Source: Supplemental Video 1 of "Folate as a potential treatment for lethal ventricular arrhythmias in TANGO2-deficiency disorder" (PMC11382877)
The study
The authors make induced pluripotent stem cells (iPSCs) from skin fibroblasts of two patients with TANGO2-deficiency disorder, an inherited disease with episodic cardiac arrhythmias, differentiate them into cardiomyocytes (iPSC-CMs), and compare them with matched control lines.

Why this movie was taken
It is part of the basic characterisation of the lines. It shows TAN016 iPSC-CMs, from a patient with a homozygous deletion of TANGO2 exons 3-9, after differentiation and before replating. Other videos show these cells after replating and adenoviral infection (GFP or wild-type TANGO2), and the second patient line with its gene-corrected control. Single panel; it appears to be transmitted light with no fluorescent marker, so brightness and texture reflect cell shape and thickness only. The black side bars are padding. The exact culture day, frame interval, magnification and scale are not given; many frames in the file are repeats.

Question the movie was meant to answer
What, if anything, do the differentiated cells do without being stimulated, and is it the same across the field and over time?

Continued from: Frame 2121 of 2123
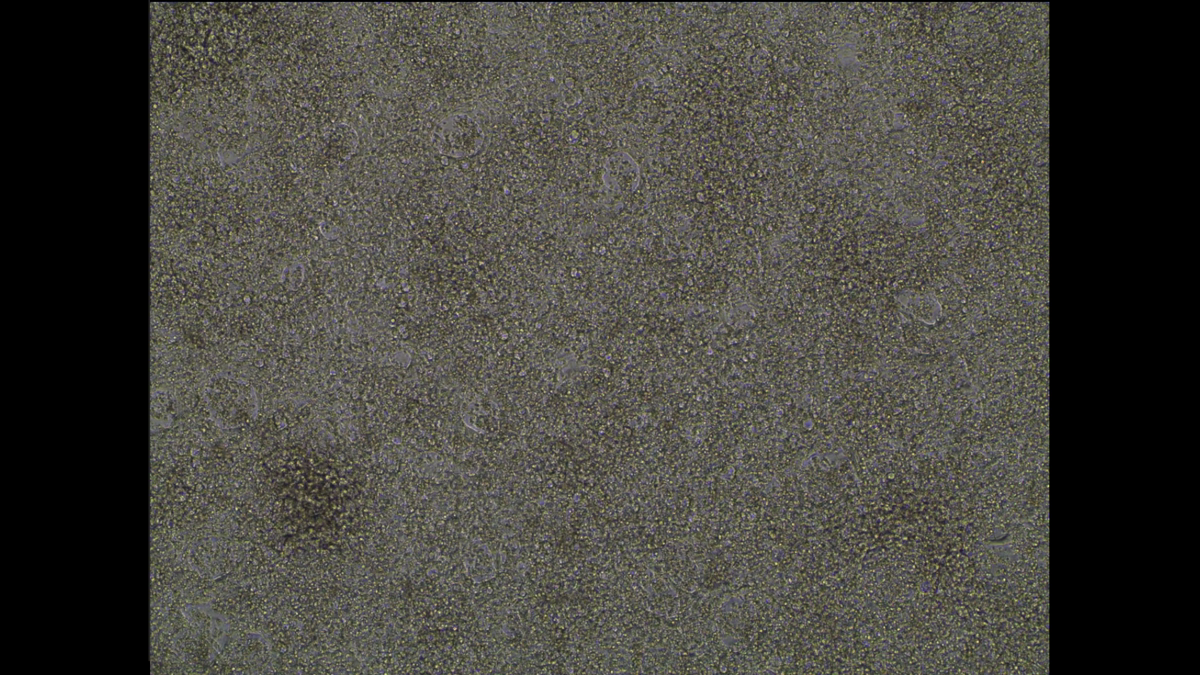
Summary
The TANGO2-deficient iPSC-CM sheet beats spontaneously from the first frames to the last. Each beat is a travelling contraction: cells shorten in sequence, stretch those ahead, and recoil, with displacements of only a fraction of a cell's width (up to about 0.3% of the field). A given spot is activated roughly 30 times, most often every 50-64 frames (median about 56).

Two patterns alternate. In orderly spells (about frames 161-340, 709-790, 970-1220 and 1300-1420) a front usually leaves the side by the right-hand mound and crosses to the upper-left patches in about 15-22 frames, followed by a weaker band that is probably relaxation. In other spells (about 30-105, 510-597, 845-925, 1433-1540, 1649-1925 and 2030 to the end) a front breaks or bends and returns to tissue it has already activated, always clockwise. The longest lasts about five turns of 56 frames. Some cells then beat early, after about 40 frames, while others miss a beat.

The mounds and patches keep their places, and there is no detachment or sustained contracture. Spread from cell to cell implies coupling, presumably by gap junctions; voltage and calcium were not recorded. The frame interval is unknown, so rates cannot be given per minute.

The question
Unstimulated, the cells contract rhythmically in propagating waves. The behaviour is not the same across the field: opposite corners are out of phase by about a third of a cycle in orderly beats (frames 1033-1047), and during circling some areas contract while others are stretched and skip (frames 61-97 and 869-897). Nor is it the same over time: the most uniform stretch (frames 1086-1211, intervals 48-58) contrasts with sustained reentry at frames 1649-1925. Local beat intervals can look normal during reentry; the direction of spread reveals it.

Whether TANGO2 loss promotes this is not answered. Travelling contraction waves also appear in the other patient line, TAN002, before replating. Its gene-corrected counterpart beats with a more regular repeating pattern, but it is not a matched control for TAN016 and each line has one field. Spontaneous circulating waves also occur in closed-loop hiPSC-CM tissue made without this disease (PMC10850789, PMC7070090), and spontaneous reentry in neonatal rat monolayers on glass (PMC4452796).

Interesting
Fronts repeatedly lag, bend or break beside the smooth-rimmed right-hand patch (frames 33-49, 293-309, 841-857, 1165-1181, 1657-1665 and 2029-2045). Non-muscle cells, weak coupling or slow recovery there could cause unidirectional block. I am confident of the place, not of the cause. Voltage mapping of the same field, then connexin 43, troponin T and vimentin staining, would test it.

Several episodes end as a wave from the right-hand side meets the circling one (frames 105-109, 921-925, 1517-1537 and 1901-1925). Collision probably closes the excitable gap. Confidence is moderate; pacing at that side during circling should end it at predictable phases.

Orderly fronts are followed about 40 frames later by a weaker band, probably relaxation, so cells may stay shortened for most of a cycle. Neighbours pulling on a stiff dish can also make motion multiphasic, even where action potentials are identical (PMC9299844). Simultaneous calcium and motion imaging, before and after blebbistatin, would separate these.

